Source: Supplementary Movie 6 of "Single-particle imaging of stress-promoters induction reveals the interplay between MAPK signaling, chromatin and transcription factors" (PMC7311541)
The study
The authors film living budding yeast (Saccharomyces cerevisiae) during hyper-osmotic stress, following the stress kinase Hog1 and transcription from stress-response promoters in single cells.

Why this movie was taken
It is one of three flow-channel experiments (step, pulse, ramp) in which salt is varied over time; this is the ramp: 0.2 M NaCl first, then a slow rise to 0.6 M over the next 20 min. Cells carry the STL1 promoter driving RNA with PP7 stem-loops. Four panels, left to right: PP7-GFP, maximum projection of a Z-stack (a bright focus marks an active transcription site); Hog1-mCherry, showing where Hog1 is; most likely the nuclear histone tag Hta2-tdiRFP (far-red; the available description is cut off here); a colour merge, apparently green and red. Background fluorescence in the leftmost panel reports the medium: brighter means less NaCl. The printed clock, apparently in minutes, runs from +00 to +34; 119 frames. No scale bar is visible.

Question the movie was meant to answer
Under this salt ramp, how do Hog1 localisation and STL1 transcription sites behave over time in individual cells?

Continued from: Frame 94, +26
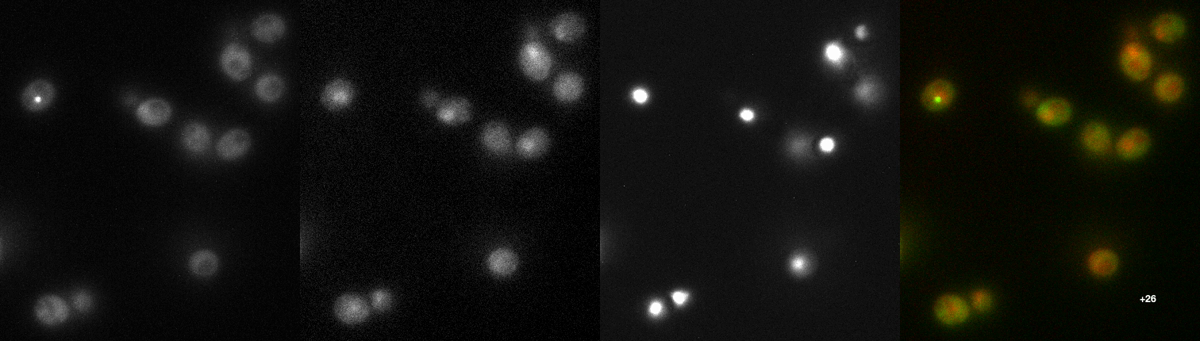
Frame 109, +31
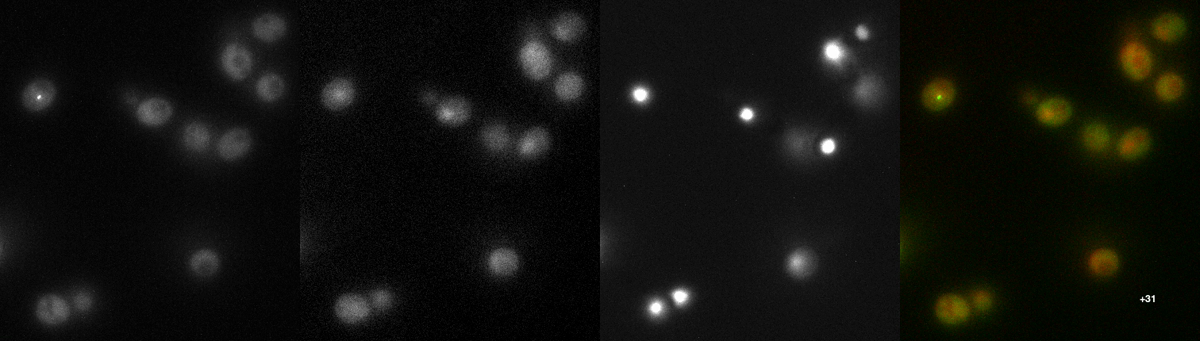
STL1 transcription is now sustained only in the isolated late responder, where it begins to weaken. Its PP7-GFP focus stays strong until about +29, then loses around a sixth of its strength by +31, though it is still distinct over the nucleus. Fewer nascent transcripts are therefore probably held at the locus, as expected if initiation is slowing while finished RNAs are released. Beside the small bud, the faint remnant disappears by about +28. The topmost cell shows only a very faint spot for about half a minute near +30. Both losses now look more like shut-off than brief pauses.

Hog1-mCherry is more even in the oval, lone lower and late-responder cells by +31, while histone marks there remain visible, which favours gradual export. The last image looks softer in nearly every cell at once, including both nuclei of the divided cell and the blurred cell of the touching pair, so part of that final step is probably focus. The cell beside the bud keeps a clear patch. With medium fluorescence low and almost flat, salt is probably no longer rising, and adaptation can catch up.

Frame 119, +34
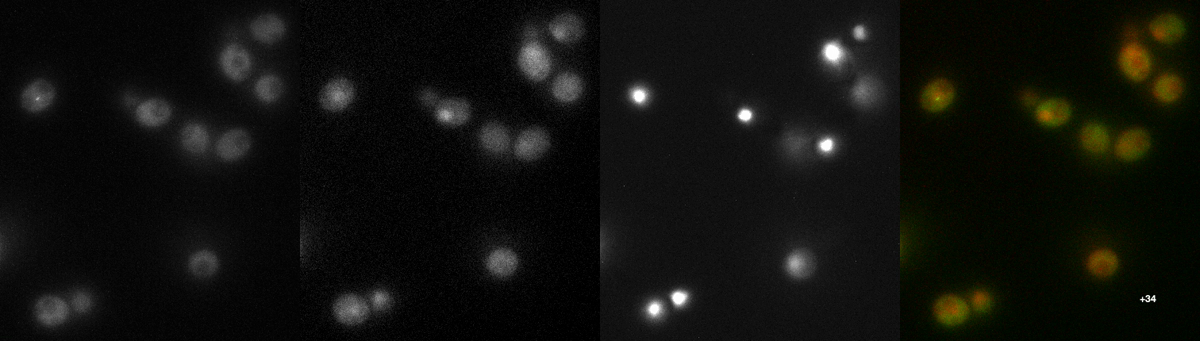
STL1 transcription is nearing its end. In the isolated late responder, the last active PP7-GFP focus keeps losing intensity after +31, to about half, and is only a faint spot over the nucleus at +34. Its histone mark stays compact, so defocus is an unlikely cause; more probably, few new polymerases initiate while finished RNAs leave the locus. No other cell restarts, which strengthens the case for shut-off.

Hog1 export advances unevenly. The sharply focused cell of the touching pair, which had held a patch, becomes nearly even by +34, but the cell beside the small bud keeps clear nuclear Hog1 without a focus. The topmost cell and the smaller body of the divided pair also keep patches, the latter sharper again than at +31, so its softening then was probably focus.

Across the ramp, then, Hog1 entered nuclei almost together, stayed enriched while the medium reported rising salt, and declined slowly once salt levelled off, without a visible second surge. STL1 fired in asynchronous bursts in only some cells. Promoter state probably sets that timing, with adaptation closing the response.

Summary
Budding yeast answer external salt through Hog1: kinase activated by osmotic stress enters the nucleus and helps switch on genes such as STL1, and restored turgor then lets it leave. Here Hog1 is spread through the cells at +00, and no STL1 focus is visible. The medium dims sharply late in minute +01, indicating salt, and cell outlines shrink by roughly 5 to 7% in area. By +02 Hog1-mCherry gathers over most sharply focused nuclei, and it keeps accumulating until about +07 to +12. Medium fluorescence then falls steadily until about +22 and levels off, as expected for a 20 min ramp. Hog1 stays enriched through most of that rise and declines slowly from about +20.

STL1 transcription follows about four minutes after Hog1 entry. PP7-GFP foci appear around +06 in two cells, at +08 in the isolated late responder and near +12 to +13 in the topmost cell; the divided cell shows only weak flashes near +09 and +11. The foci fade and return independently over minutes, probably reflecting bursts of polymerase initiation, though some flicker between images is probably focus. From about +26 only the late responder keeps a strong focus, weakening after +29 to a faint spot at +34. By then Hog1 has lost much of its nuclear enrichment, probably through adaptation, but it remains in the cell beside the small bud and a few others.

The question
The movie answers this largely. Hog1 enters nuclei almost together (+02), peaks late (nuclear-to-cytoplasmic ratio about 2.0 at +12, against 1.2 at the start), holds to about +18 and declines gradually to about 1.6 by +34, without a clear second surge. Rising salt is the likely reason: in the same study's step movie Hog1 is back near baseline by +17, and in its pulse movie it leaves within about a minute or two of washout. In other work, Hog1 cannot adapt perfectly to a ramp (PMC2831999). Only five cells show STL1 foci, one of them weakly; onset and bursting differ between them (+06, +08, +13, +18, +22), and single foci can return many minutes after disappearing. Nuclear Hog1 therefore precedes transcription but does not predict its timing or strength. Hog1 images only every 50 s, bleaching, blurred nuclei and the small number of cells limit the answer.

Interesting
First, the late responder starts a long STL1 round near +19, close to the top of the ramp, with only moderate nuclear Hog1, whereas the cell beside the bud keeps nuclear Hog1 at +34 without a focus. An opened promoter may retain competence, or the higher salt may have reopened it. The mismatch is fairly secure, the explanations tentative. Holding salt at the level reached by +12, while measuring promoter chromatin, would separate them.

Second, several active foci sit at or near the nuclear edge, and the one beside the bud returns at the same bud-facing edge, although the late responder's lies over the nucleus. In other work, Hog1 keeps the STL1 gene at the nuclear periphery and nuclear-basket proteins join stress promoters (PMC3682539), so this reporter might be held there too if it behaves like the native gene. Confidence is moderate, because projection loses depth. Three-dimensional imaging with a labelled pore and locus, with and without basket proteins, would test it.

Third, cells barely regain size: outlines stay some 6 to 8% smaller than at the start, the small bud does not visibly enlarge, and no new buds are evident. In the step movie cells shrink about as much but pass their starting size by about +18. Continued salt rise may keep offsetting water recovery and growth. Confidence is low: only about five cells per movie could be outlined, and focus affects edges. Volume and cell-cycle markers under ramp and step, with and without Hog1 inhibition, would tell.

